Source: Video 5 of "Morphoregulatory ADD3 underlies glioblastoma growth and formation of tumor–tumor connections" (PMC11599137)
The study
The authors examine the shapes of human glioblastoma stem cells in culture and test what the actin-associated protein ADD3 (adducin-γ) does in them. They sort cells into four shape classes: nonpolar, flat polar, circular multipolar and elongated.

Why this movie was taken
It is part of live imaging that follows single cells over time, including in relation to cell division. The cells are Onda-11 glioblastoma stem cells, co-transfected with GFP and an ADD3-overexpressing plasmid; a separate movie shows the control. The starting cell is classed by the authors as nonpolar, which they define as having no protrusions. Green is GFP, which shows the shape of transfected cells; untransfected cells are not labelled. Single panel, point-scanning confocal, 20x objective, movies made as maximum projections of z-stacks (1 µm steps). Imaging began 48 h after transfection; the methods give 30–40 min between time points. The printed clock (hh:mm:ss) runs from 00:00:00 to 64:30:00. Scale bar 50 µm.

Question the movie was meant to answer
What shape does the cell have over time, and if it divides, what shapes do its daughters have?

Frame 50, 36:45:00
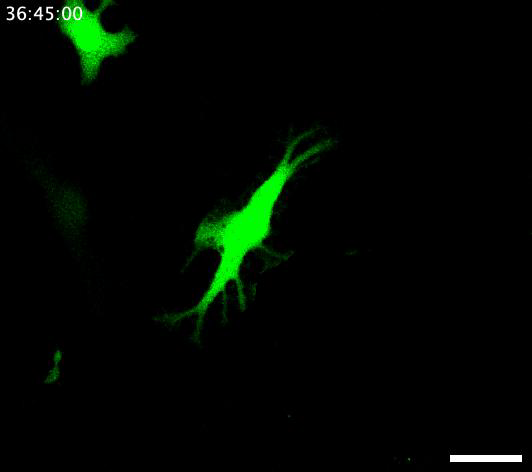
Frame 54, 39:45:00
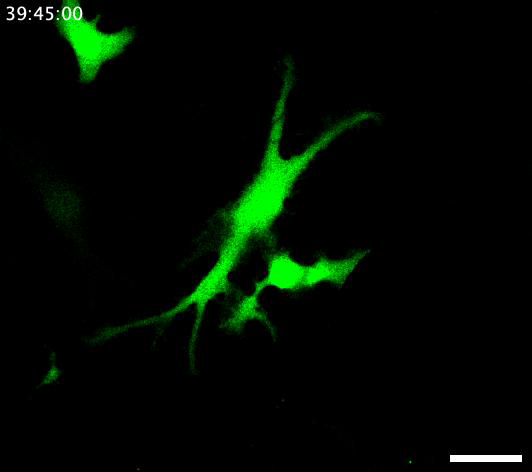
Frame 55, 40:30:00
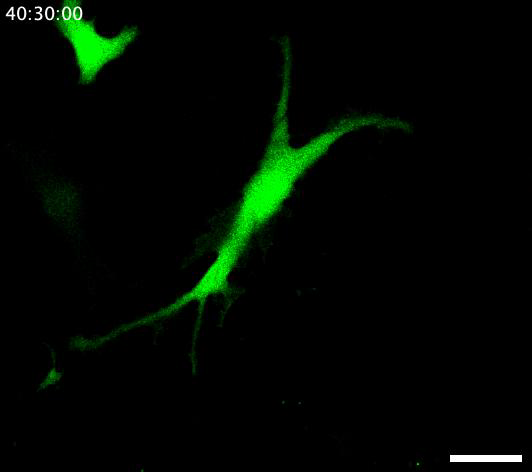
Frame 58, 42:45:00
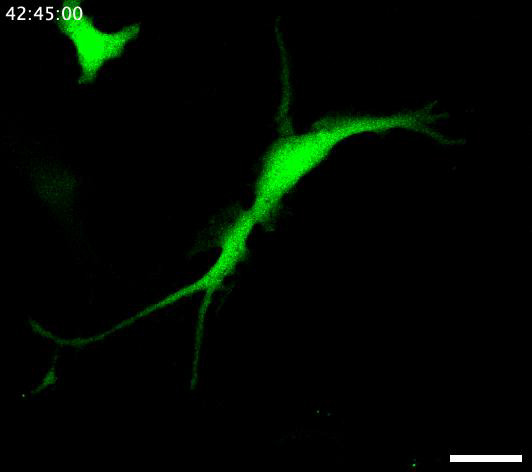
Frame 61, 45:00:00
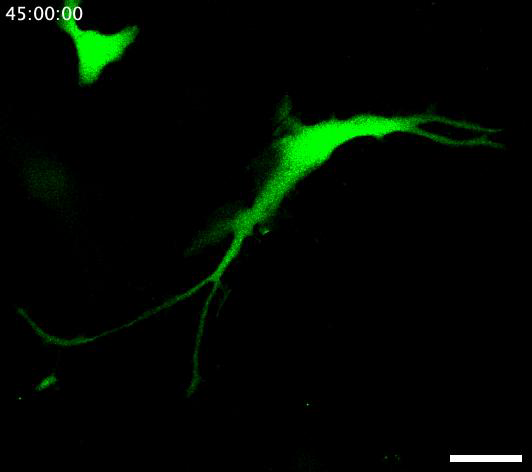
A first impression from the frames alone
A post-division arm grows back to the shed fragment and repeatedly touches or joins it. Frames: about 13 h after severing, a new arm extends along nearly the same direction as the lost process. It reaches the fragment around 41:15–42:45, withdraws, leaves a bead, then is continuous with the fragment in outline at 62:15 and thread-linked or separate in neighbouring frames. Inference: the fragment or the adhesive or matrix track behind it may guide regrowth, and cytoplasm may be exchanged. Chance is possible, because the arm's tip first passed beside the fragment.

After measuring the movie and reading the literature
A cell's new arm meets its cast-off piece
In one movie, a brain-tumour cell left a piece of its arm behind as it divided, and about 17 hours later a new arm met that still-moving piece and touched it repeatedly for a day, but nothing shows that the piece guided the arm or that they rejoined.

Tests that would decide the interpretation (bleaching the fragment, ablating it, comparing many cells) cannot be run on this movie, so the cause is untested. The observation itself holds, for one event in one cell.

Before division this ADD3-overexpressing glioblastoma cell had a process 160 um long to the lower left. It thinned and parted by about 24:00 as the cell rounded. The tip stayed for the rest of the movie, about 42 h. It kept its GFP, turned, and put out a process of its own before anything reached it.

About 14 h after the break a new arm extended at 218-222 degrees, where the fragment lay. The gap closed from 55 to 10 um in frames 52-55 and outlines joined at frames 56-58. The arm overshot, turned away and shortened back to the junction. It later withdrew, dropped a bead that closed on the fragment, and was joined in outline at frames 84, 86, 88 and 90, with separations between. Drift and repeated frames do not explain this. Which daughter owns the arm is not seen, as the daughters overlap until frame 54.

The simplest reading is outgrowth in a favoured sector, then sticky contact. The long axis was kept roughly, and footprint memory with severed retraction fibres is known. But the contacting arm came from a process first pointing to 240-243 degrees, which swung to 222, and its path differed from the old one until near the fragment. That loosens axis memory and leaves room for guidance. Against guidance are the overshoot and the count: 1 of 2 remnants here and 1 of 3 in Video 2 were clearly met or had their place re-occupied. Chance alone gives 0.11-0.20.

Exchange of cytoplasm is not supported: no lasting GFP step, and the fragment stays 2-3.5 times brighter than nearby arm. This is a weak negative, as thickness differs and a membrane gap cannot be resolved.

The post-division, repeated form was seen in 0 of 4 other movies. Video 2 shows one interphase arm regrow to a tip site in about 37 min.

The text passages, Fig 4, Fig S4 and review history do not mention the event. I found no report of a tumour cell repeatedly meeting its own fragment, though worm axons re-fuse with theirs (abstracts). It is a real but single case of known behaviours.

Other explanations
1. Fragment or adhesive track guides the arm (about 15%). For: bearing match f52-57; swing from 240 to 222 deg; overshoot shortened back to the junction; place re-occupied in Video 2. Against: overshoot; different path; clear re-contact or re-occupation for only 2 of 5 remnants over both ADD3 movies (1 of 2 here, 1 of 3 in Video 2), one more in Video 1 ambiguous. Decisive tests (ablation, many-cell arm directions) cannot be run on these data.
2. Pure chance (about 15%). At least one of four random arms within 5 deg: 0.11; within 10 deg: 0.20. Not excluded.
3. Never fully severed, tether below black level (may coexist with any). For: faint threads f30-34, f70-80; clipped black, compression. Against: no link visible over more than 50 um at f35-50.
4. Fusion with exchange (below 5%). For: outlines continuous at times. Against: no lasting GFP step, persisting brightness boundary. Weak negative: thickness, projection, narrow neck. Photobleaching needed.
5. Unseen or dim neighbour guides both (about 5%): a dim cell sends a process towards the area at f36-44.
6. Overlap in projection without contact: cannot be excluded for any single frame; 'joined' means in outline.

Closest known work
Nearest opened: PMC7614879 (passages). Same: retraction fibres sever at mitotic rounding; daughters otherwise respread along them into the mother's footprint. Differs, and what is left as new: one long-lived motile remnant met repeatedly by a post-division arm after a long gap.
Opened (passages): PMC7619237, interphase shape governs mitosis; no severing or re-contact found.
Abstract only, not opened: PMC8257581 and PMC9091308 (own trails); PMC10826056 (glioblastoma migrasomes); PMC5290330 (process regrowth after mitosis); PMC10167995 and PMC7255867 (worm axons re-fuse with severed fragments). Two searches for a tumour cell meeting its own fragment found no match; titles and abstracts only.

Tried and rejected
GFP exchange test: no lasting step. Drift: too small. Random-arm simulation: 0.11-0.20, does not exclude chance. Gap at threshold 25 discarded (breaks dim arms); at threshold 8 the f62-63 and f78-82 values are inflated by thin or broken arms and not used. First log-scale crop cut off the fragment's top; redone in a check. Strict axis memory narrowed after seeing that the contacting arm came from the 240-243 deg process. First reader's 'leaves a bead' is right, but at 57:45, long after first contact. Not run: photobleaching, ablation, population arm directions (need new experiments).

